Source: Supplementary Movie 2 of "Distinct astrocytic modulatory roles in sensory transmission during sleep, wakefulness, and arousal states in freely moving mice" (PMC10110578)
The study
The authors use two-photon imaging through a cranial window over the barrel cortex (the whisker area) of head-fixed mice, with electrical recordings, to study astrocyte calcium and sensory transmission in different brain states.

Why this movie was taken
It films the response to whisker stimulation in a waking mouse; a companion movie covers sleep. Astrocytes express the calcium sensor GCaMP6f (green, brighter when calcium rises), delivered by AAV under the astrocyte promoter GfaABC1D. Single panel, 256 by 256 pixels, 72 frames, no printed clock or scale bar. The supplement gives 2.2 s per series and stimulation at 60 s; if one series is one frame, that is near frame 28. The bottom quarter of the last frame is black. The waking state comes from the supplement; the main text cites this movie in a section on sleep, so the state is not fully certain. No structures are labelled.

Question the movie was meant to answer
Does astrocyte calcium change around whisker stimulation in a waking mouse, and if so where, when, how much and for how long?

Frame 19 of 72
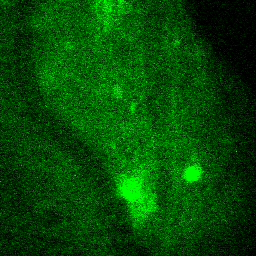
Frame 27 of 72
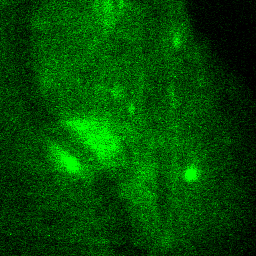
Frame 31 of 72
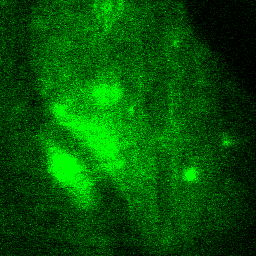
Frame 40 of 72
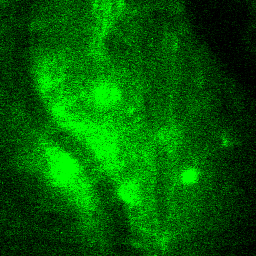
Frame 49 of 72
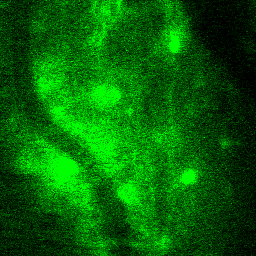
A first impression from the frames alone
The same cells switch from brief calcium transients to long plateaus. Frames show the vessel-side astrocyte firing at frames 17-25 and recovering in about 15 s if a frame is 2.2 s, then firing again from about frame 33 and staying high to the end. The distant astrocyte does the same: a short event at frames 23-29, then a rise from frame 45 with no recovery by frame 72. The compact body dims by about frames 29-33 and stays bright after its second rise. Each cell acts as its own control, so differing sensor expression cannot explain the change in duration. SERCA uptake evidently can clear these cells quickly, so the later plateau implies that a lasting Gq/IP3 drive, sustained calcium entry, or slower extrusion was added. The background describes a stimulus response, not a change of firing mode. Inference: the network entered a different state around frames 26-33, possibly through arousal.

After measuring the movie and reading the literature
Two astrocytes flash, then stay bright
In one movie of a mouse's whisker cortex, two of the three bodies that brightened early, both of them astrocytes, first showed a calcium rise lasting seconds and later a second rise that was still raised when the recording ended; why it lasted is untested.

The cause is untested: no sham trial, blocker, state record or z-stack accompanies this movie. What is seen is narrow. Of three bodies that brighten early, two astrocytes show a short event and later a long one; one repeat each, one movie.

The cell beside the vessel is above half-maximum for six frames, recovers, and rises again for at least 37. Eight to twelve frames after onset the first event keeps 11% of its peak and the second 96%. I withdraw the statement that the peaks are equal, because the ring was up to 28% saturated in the frames checked. In an unsaturated patch of the same territory the first event is larger yet lasts six frames against 29, so size does not explain the longer second event there. The cell by the dark corner lasts five frames and then at least 27, but its second event is 2.4 to 3.5 times larger, so it does not separate duration from size. At 2.2 s per frame these are about 11-13 s against at least 59-81 s.

The compact body fails. After correction for a 10-pixel drift it shows two transients, the second returning to the earlier trough.

Saturation does not create the contrast. Spill-over is unlikely for the first soma, though the reference region lay on the quieter side. A focus shift may add to late brightness; the vessel cell's second rise is gradual, about five frames.

The proposed arousal switch is poorly supported. The large episode starts at one site at frame 26, slightly before the nominal stimulus, and onset rises with distance (rho 0.62 over 21 sites). That fit used an origin chosen from the data and sites that are neither separate cells nor independent. More important, 9 of the 21 sites end below half of their peak and five last only 13-19 frames. Joining the episode is therefore not enough to give a plateau, and I lower the probability that it lengthens the events. SERCA is not identified.

The sleep movie's five largest events last 11-44 s, but my detector weakens very long rises and the field differs. In the parts of the paper I read, the switch is not reported; aroused signals are called short-lasting, decay near 14 s, and its awake traces stop at 25 s. Figures 4, 6 and 7 were not opened.

The nearest paper I opened described spontaneous spikes and plateaus averaging 160 s in rat cortical astrocytes in 2004; broad durations nearly unrelated to peak followed in 2008. What is left is both types in turn in two cells, where chance order cannot be rejected. Real, modest, a new case of a known kind.

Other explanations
1. Network arousal switch at frames 26-33 (first reader), about 10%. For: the paper links LC/NE to large responses. Against: onsets staggered over ~20 frames, D joining at frame 45. Untested: no state record.

2. Whisker stimulus, about 15%. For: onset near the nominal 60 s. Against: first tiles cross at frame 26 (55-57 s), before frame 28, and the first V1 and D events came earlier. A two-frame clock error removes that objection. One trial, no sham.

3. Slow focus shift, about 10%. For: ~10 px lateral drift; texture correlation with baseline falls to 0.57-0.77 (the early 0.94-0.97 is inflated because those frames are the reference). V1's second rise is gradual, ~5 frames, not abrupt. Against: both somata had already flashed in place, and D's second rise is fast (ring 120 to 178 in one frame). Not excluded as a contributor to late brightness.

4. Merged repeated spikes through saturation, <5%. V1's unsaturated territory and D's outer ring show no dips at frame-rate sampling.

5. Stress from the acute preparation or light, about 15%. For: same-day craniotomy, dura removed; the field fills and largely stays bright. Against: active area and many sites decline by the end. Untested.

6. Chance order of a short and a long event: part of the best explanation. With n=2 it cannot be rejected. In vivo durations are broad, and events near one site of Movie 1 range from 11 to 44 s (same cell not checked).

SERCA: fast recovery shows the cells could clear calcium then. It does not identify SERCA.

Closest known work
Nearest: PMC387267 (Hirase 2004; opened at keyword passages). Same: in vivo two-photon imaging of cortical astrocytes, spikes (5-50 s) and plateaus (>50 s, mean 160 s), both spontaneous; 11% of cells had a spike and 52% a plateau in 10 min. Differs: anaesthetised juvenile rats, Fluo-4. Left as new: both types in turn in one soma, in 2 cells of a reportedly awake mouse with GCaMP6f. The passages read do not describe order within a cell; the paper may show it elsewhere.

PMC2424136 (Takata & Hirase 2008; opened): broad, exponential-like durations (mean 33-35 s, SD ~35 s), weakly or not related to peak. Makes a chance short-then-long pair plausible.

PMC5660282 (Taheri 2017; opened): single-peak, plateau and long-lasting responses to ATP in slices; kinetics vary between cells and trials; blocking store-operated channels removes plateaus in the model.

PMC8021869 (opened): norepinephrine gives a peak then a plateau that needs store-operated entry; olfactory bulb slices.

PMC5524333 (opened): awake GCaMP6f, locomotion and startle responses >10 s.

PMC10089924 (search result only, not opened): arousal, NE and astrocytes.

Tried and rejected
- Compact body as a third switching cell: rejected (two transients).
- Equal peaks in V1: withdrawn because the ring is partly saturated; the unsaturated patch shows the first event larger.
- Bigger event lasts longer: rejected for V1's unsaturated territory, not for D.
- Merged spikes: rejected in unsaturated or little-saturated pixels.
- Spill-over: made unlikely for V1's soma, but with a clipped soma and an eastern reference only; not tested for D.
- Plateau as the rule in the episode: rejected (9 of 21 sites below half at the end).
- Synchronous switch at frames 26-33: not supported by the onset map.
- Focus test by texture correlation: inconclusive.
- Front speed: not given; no scale bar, loose fit.

